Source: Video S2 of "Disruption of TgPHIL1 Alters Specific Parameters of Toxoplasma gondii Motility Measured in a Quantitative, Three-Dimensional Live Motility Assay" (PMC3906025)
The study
The authors set up a live imaging assay to follow how T. gondii tachyzoites, the fast-replicating invasive stage, behave in a three-dimensional, extracellular matrix-like gel (Matrigel), because motility had mostly been studied on flat coated glass. They also compare parasite lines that differ in shape.

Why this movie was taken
It belongs to the basic description of parasites in Matrigel. Live tachyzoites were incubated with an antibody to TgSAG1, the major GPI-linked surface protein, directly conjugated to Alexa Fluor 488, washed once, mixed with Matrigel and placed in a thin glass chamber at about 35 °C. The single greyscale panel shows this fluorescence; bright signal reports labelled TgSAG1. The caption does not name the strain; no drug treatment is mentioned. Imaging was by epifluorescence with a 20× objective, with z-stacks taken every 0.88 s for 60 s; whether the frames shown are projections of the stacks is not stated for this movie. The printed clock runs from 0:00:00.9 to 0:01:00.1. Scale bar 10 µm. Playback is 8.8× speed.

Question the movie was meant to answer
How do the parasites behave in the gel over one minute, and where is the labelled surface protein found during that time?

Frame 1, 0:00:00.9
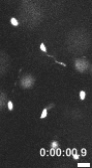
Toxoplasma tachyzoites, crescent-shaped cells about 7 µm long, are suspended here in a matrix through which they can move without cilia or pseudopods. In the standard model, apical micronemes secrete adhesins that grip the surroundings, and actin and myosin A beneath the plasma membrane drive them rearward, so the cell glides forward, apical end first. TgSAG1 is different: its GPI anchor holds it in the outer leaflet, with no direct link to that motor. Labelling it before embedding lets the movie ask whether surface protein stays on the cell or is left in the gel as the parasite moves.

Most in-focus parasites are bright all over, so they still carry abundant labelled SAG1; the hazy discs are probably parasites at other depths. Two cells already have SAG1 outside the body. The upper central one has a thin, beaded, wavy trail roughly 20 µm long, nearly three body lengths, and the lower central one has a short, blurred tail. These cells probably glided before recording began, shedding SAG1 from the rear, and the waviness would fit a corkscrew path. One frame cannot show movement, however, or separate shed material from a membrane tether. The parasites without trails may be resting or may not yet have moved.

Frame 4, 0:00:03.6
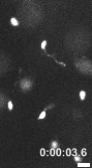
Several tachyzoites are gliding and leaving labelled SAG1 behind, which confirms that the two trailed cells are motile. The upper central parasite advances about 2 µm in 2.7 s, nearly 1 µm/s in the image plane, while its body swings to a new heading. The far end of its trail stays put and new trail appears only at the cell's rear. The lower central parasite moves similarly, pointed end first, drawing out a thin neck between its body and the older blurred deposit.

Because the trails keep their position and bends rather than being towed or pulled straight, their SAG1 is probably stuck to the gel, though a continuous membrane strand anchored there remains possible. The swing fits a corkscrew path but is less than a full turn.

Two out-of-focus parasites and one near the scale bar also move, while other bright cells stay still, so this is not gel drift: motility is switched on cell by cell. The moving bodies still carry abundant SAG1, but their signal is clipped at the top of the display, so a partial loss of surface label would not show.

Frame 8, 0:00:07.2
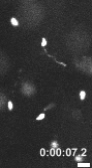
Both central tachyzoites keep gliding, but more slowly, each covering about 2 µm in 3.6 s, or roughly 0.5 to 0.6 µm/s in the image plane. The SAG1 trails do not follow them: each trail's near end stays in place, and a dim stretch of about 2 µm opens behind the cell's rear. A stationary trail end favours SAG1 left attached to the gel, but blur from the bright body reaches into the dim stretch, so faint deposit or a thin membrane strand there cannot be excluded. Label is therefore laid down unevenly, or lies at uneven depth, which would also explain the beading.

Both bodies turn as they advance and now show a narrower front. A curved cell rotating along a corkscrew path would explain this. So could a true constriction: later Matrigel work found that moving tachyzoites pass through a ring-like zone of attachment that pinches the body and sweeps SAG1 antibody rearward (PMC9839348). These outlines are too coarse to tell the two apart. The hazy parasite left of centre travels nearly 4 µm, about 1 µm/s, while becoming more diffuse, as expected if it is also moving in depth. The other bright cells remain still.

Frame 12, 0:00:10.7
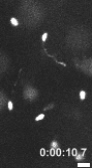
The upper central tachyzoite speeds up again, covering about 4.5 µm in 3.5 s. It hardly advances in the first second, then reaches nearly 2 µm/s before slowing, so gliding comes in surges. In 3D gels such bursts have been tied to a body passing through a fixed ring of attachment, speeding up once the ring is past mid-body (PMC9839348). Here the body briefly narrows at the waist just before the surge, becomes oval, then curves toward a new heading. That sequence would fit the ring, but a curved cell rolling about its axis, or a tight spot in the gel, would look similar.

Very faint SAG1 now spans much of the stretch this cell has just crossed, so deposition is uneven rather than absent there. The older trail keeps its bends, still favouring attachment to the matrix.

The lower central parasite nearly pauses, moving under 1 µm as its front becomes blunter. A separate faint, beaded line near the stationary left-hand cell may be its earlier trail, or another parasite's, so stillness now need not mean it never moved.

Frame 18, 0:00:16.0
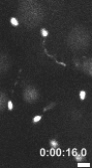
Both central tachyzoites keep gliding, slower on average and each at its own rhythm, so thrust is set cell by cell. The upper one advances about 3 µm in 5.3 s (0.6 µm/s in the image plane), creeping steadily and then quickening in the last second. The lower one creeps about 1 µm by 12.5 s, covers nearly 1.5 µm between 12.5 and 14.3 s, then nearly stops, so surging is not unique to one cell. A third cell joins them: the parasite just above the clock, still until now, shifts about 1 µm at the end of the interval. Adhesions engaging and letting go could explain these starts and stops, as could local gel resistance.

The upper body shortens in outline and tilts the other way, and the lower one loses its waist. A curved cell rolling or tipping in depth would do this, though neither completes a clear turn.

A new SAG1 bead remains near where the upper cell's rear was at 10.7 s, supporting uneven deposition onto the matrix. The lower cell's rear tapers toward its trail, so a thin strand remains possible. The faint left-hand beads point toward the stationary cell below them, making that cell their likelier source.

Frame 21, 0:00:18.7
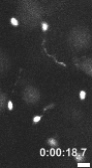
The upper central tachyzoite extends the surge that began late in the last interval, while the lower one stalls. The upper cell covers about 5 µm in 2.7 s, its steps lengthening from roughly 1.1 to 1.9 to 2.3 µm, so it ends near 2.6 µm/s, its fastest yet. As it accelerates, its long axis swings out of its recent tilt to lie nearly along its path by 17.8 s, then starts to lean back by 18.7 s. Repeated side-to-side swings strengthen the corkscrew reading, though no full turn can be followed.

Its last SAG1 beads stay fixed while the rear pulls about 6 µm ahead, leaving little detectable label between. This supports attachment to the gel; perhaps faster gliding spreads shed protein more thinly.

The lower parasite barely moves, and its rear still tapers toward its trail, so a strand there remains possible. It may lack productive adhesions or be held by the matrix. The parasite above the clock shifts about 2 µm and blurs, probably also moving in depth.

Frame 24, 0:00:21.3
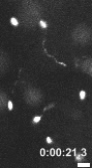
Tachyzoites here glide in depth as well as sideways, shown most clearly by the parasite above the clock. It travels about 3 µm in 2.6 s (roughly 1.1 µm/s in the image plane), while its diffuse SAG1 signal condenses into a compact, bright body. Movement into focus explains this better than a gain of surface protein, and supports the depth motion I inferred from its earlier blurring. Its true path is therefore longer than its in-plane track. No clear trail follows it, but any deposit could be faint or out of focus.

The upper central cell's surge ends: its steps shrink from about 1.0 to 0.7 µm, perhaps as productive adhesions are lost or gel resistance rises. Its axis tilts again while its older SAG1 trail stays fixed. The stretch it crossed at speed is not empty: a faint patch of label lies there, well below the brightness of the last beads, so the fast stretch was coated thinly, or lies deeper.

The lower central cell remains stalled, its rear still tapering toward its trail. A hazy parasite at the upper right keeps moving, so the stall is local to that cell.

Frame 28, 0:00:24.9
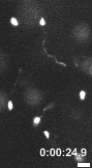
The tachyzoite above the clock now goes through its own surge: it covers about 5 µm in 3.6 s, each step longer than the last, so its speed climbs from about 0.7 to over 2.5 µm/s in the image plane. It slims from a plump oval to a curved crescent as it accelerates. Rolling or tipping of a curved cell would explain this, and part of the apparent speed-up may be motion turning into the image plane. Adhesions gaining grip could also contribute. Its body still carries strong SAG1 signal, with only an uncertain faint haze behind it.

The upper central cell creeps about 2 µm while its axis swings back. The faint SAG1 between its rear and the older trail has neither moved nor changed in brightness since the cell left it, as expected of a deposit held by the gel, although a thin anchored strand would also stay put.

The lower central cell advances about 1 µm and rounds in outline, so it is probably tipping or turning although nearly stalled. A fine SAG1 strand still projects from its rear toward the fixed deposit.

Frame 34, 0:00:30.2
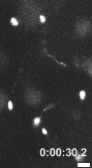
The tachyzoite above the clock ends its surge and reveals its own SAG1 trail, making it the third moving parasite clearly seen with label behind it. Its steps shrink from roughly 1 µm to about 0.3 µm, giving a total of nearly 3 µm in 5.3 s. As it slows, a fine strand about 4 µm long becomes visible at its rear, clearest near 27.5 s. Shed protein may accumulate more densely during slow gliding, but the cell and strand could simply have moved into focus. Its crescent also becomes a shorter, two-ended taper, probably as the curved body rolls or tips.

The upper central cell creeps only about 2.5 µm, yet bows sideways and then tilts back, so turning continues with little forward progress. The faint SAG1 between its rear and older trail persists unchanged within the noise, which fits a deposit in the gel but leaves a thin strand possible. The lower central cell remains stalled with its rear strand, while the hazy upper-right parasite glides about 4 µm, so pauses remain cell-specific.

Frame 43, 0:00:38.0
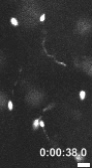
The tachyzoite above the clock surges again and this time lays down a clear SAG1 trail. It travels about 6 µm in 7.8 s, almost stationary at first, then near 2 µm/s between 32.8 and 34.5 s, then about 0.6 µm/s. Behind it, beaded label lengthens to roughly 10 µm along its path. The part it crossed during the surge is nearly blank, and a bright bead lies where it slowed, as expected if SAG1 is shed at a similar rate whatever the speed; changing depth could do the same. Its outline narrows into a curved wedge and fills out again, as a rolling crescent would.

It slows beside the lower central cell, perhaps through contact, although the two may lie at different depths. That neighbour creeps about 2 µm and elongates, so its stall is easing, with no abrupt push visible; its rear strand persists.

The upper central cell advances under 1 µm while its axis swings over by roughly 60°, so it turns almost on the spot. Its whole trail, bends and dim stretches included, keeps its place and brightness, so the uneven pattern is a lasting feature of the deposit.

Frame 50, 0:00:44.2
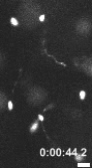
Two neighbouring tachyzoites glide in opposite directions at different times, so each drives itself. The parasite above the clock slips past the lower central cell at about 1.4 µm/s in the image plane, then slows to roughly 0.2 µm/s, covering about 5 µm in 6.2 s. The lower cell creeps at first, then speeds up to nearly 1 µm/s as the other slows, for a total of about 3 µm. Moving fastest while still alongside argues against contact as the main brake; they may lie at different depths.

The passing cell's outline changes from a D-shaped wedge to a tapered crescent as its axis swings, again consistent with a curved body rolling. A SAG1 bead near its rear at the start stays fixed while fainter label extends the trail toward the advancing cell. That supports deposition onto the gel, though a continuous strand could still be anchored there.

The upper central cell gains almost no ground but rounds in outline, probably tipping or turning in place.

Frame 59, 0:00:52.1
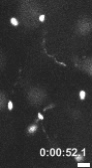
The three tachyzoites with the clearest gliding are all nearly stalled now. The lower central cell covers about 1 µm in the first second, then creeps, adding only about 1 µm more by 52.1 s. Its body rounds and its SAG1 signal grows more diffuse, so it is probably tipping or heading into depth, and part of the slowing may be motion out of the image plane. The passing cell gains only about 1 µm, and the upper central cell has now held its place for about 20 s. The hazy upper-right parasite, which glided earlier, is also still. These pauses began at different times but now overlap, which could be chance, but a shared cause such as light stress cannot be excluded.

As the lower cell pulls away, a faint SAG1 strand shows behind it, roughly in line with its older deposit beyond the passing cell. Its label therefore probably follows its track under or over that neighbour, either as deposit or as a continuous strand.

The older trails keep their bends without retracting or visibly spreading, supporting SAG1 held by the matrix. The in-focus bodies are too bright on this display to show whether gliding has cost them surface label.

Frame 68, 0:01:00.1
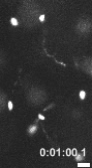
The tachyzoites end the minute almost at a standstill, but one still turns. The passing cell shifts less than 1 µm in 8 s while its long axis tilts by roughly 20°, most clearly in the last few seconds, with its trailing end swinging aside more than its front. Turning with so little advance could be a curved cell rolling, or a pivot about an adhesion near the front; the outline cannot separate these.

The lower and upper central cells hold position. The pauses range from several seconds to more than 25 s for the upper cell, but the minute is too short to tell normal rest from light stress or loss of motility.

The passing cell's SAG1 trail does not swing with its rear, favouring deposit held by the matrix over a taut tether, though a slack or undetectable strand remains possible. Older trails also keep their bends and their beads, and their small brightness changes look like flicker. Over the minute, labelled SAG1 has therefore remained on the bodies while some was left along the paths of gliding cells.

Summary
In the standard model, *Toxoplasma* tachyzoites glide by gripping their surroundings with micronemal adhesins, which actin and myosin A drive rearward. Here each parasite moved on its own schedule, in surges separated by pauses. The upper central cell covered about 19 µm net in the image plane by 21.3 s, peaking near 2.6 µm/s around 18 s, then crept and held its place after about 31 s, still swinging until about 36 s. The parasite above the clock was still until about 15 s, came into focus by 21.3 s, surged at about 24–26, 33–35 and 38–41 s, passed its neighbour, and ended about 25 µm away. The lower central cell nearly stalled from about 16 to 34 s, then resumed, covering about 15 µm overall. Three bright parasites stayed still throughout, so the gel was not drifting. Moving bodies swung side to side, fitting a curved cell rolling along a corkscrew path, though no full turn was followed. Labelled SAG1 stayed abundant on the bodies and marked their paths in the gel.

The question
The movie answers the location question fairly clearly and the behaviour question partly. Tachyzoites moved intermittently and in depth, and only some moved. Most detectable SAG1 remained on the bodies, while some lay in thin, beaded trails behind three gliding cells; blurred label also stayed where two out-of-focus cells had been. The frames at 0.9, 10.7 and 21.3 s show the upper trail extending while its older bends stay fixed; 38.0 and 60.1 s show a second cell's new trail persisting. Once a cell had left, each stretch of its trail kept its place and brightness. This favours SAG1 held by the matrix, but a thin, anchored membrane strand is not excluded. Later Matrigel work found the same kind of antibody trail behind every moving parasite examined (PMC9839348). Clipped body signal leaves the amount lost per cell unmeasured. Few cells, uncertain depth and unresolved rotation leave the fraction moving, true speed and helical path unsettled.

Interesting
1. The trails are unevenly labelled in a lasting pattern. The oldest part of the upper trail is brightest (0.9–60.1 s). In the newer parts, beads lie roughly where cells crept, and dim stretches where they surged. Steady shedding from a cell of changing speed would do this. So would a helix passing in and out of focus, an easily shed pool lost first, or SAG1 swept back in bursts at a ring-like constriction, as seen in Matrigel (PMC9839348). Confidence in the pattern is moderate, in its cause low. Compare labelled Fab fragments with whole antibody, and quantify trail label against speed in three dimensions.

2. Forward speed and turning can separate: the upper cell swung by roughly 60° while barely advancing (about 31–36 s), and the passing cell tilted about 20° near the end. Traction might be local, perhaps pivoting about one adhesion. I am confident in the tilting but not its mechanism. Fast volumetric imaging with an apical marker and matrix beads would test this.

3. A faint beaded line points toward the stationary left-hand cell, and the three main gliders later paused together, as did a hazy one at the upper right. Stillness may therefore be a temporary state, with light stress a possible contributor to the late pauses. Pausing between movements is also described for the parasites filmed in tissue in the same study. Confidence is low to moderate. Longer recordings at several light doses, then a calcium-mobilizing stimulus, would separate resting from damaged parasites.

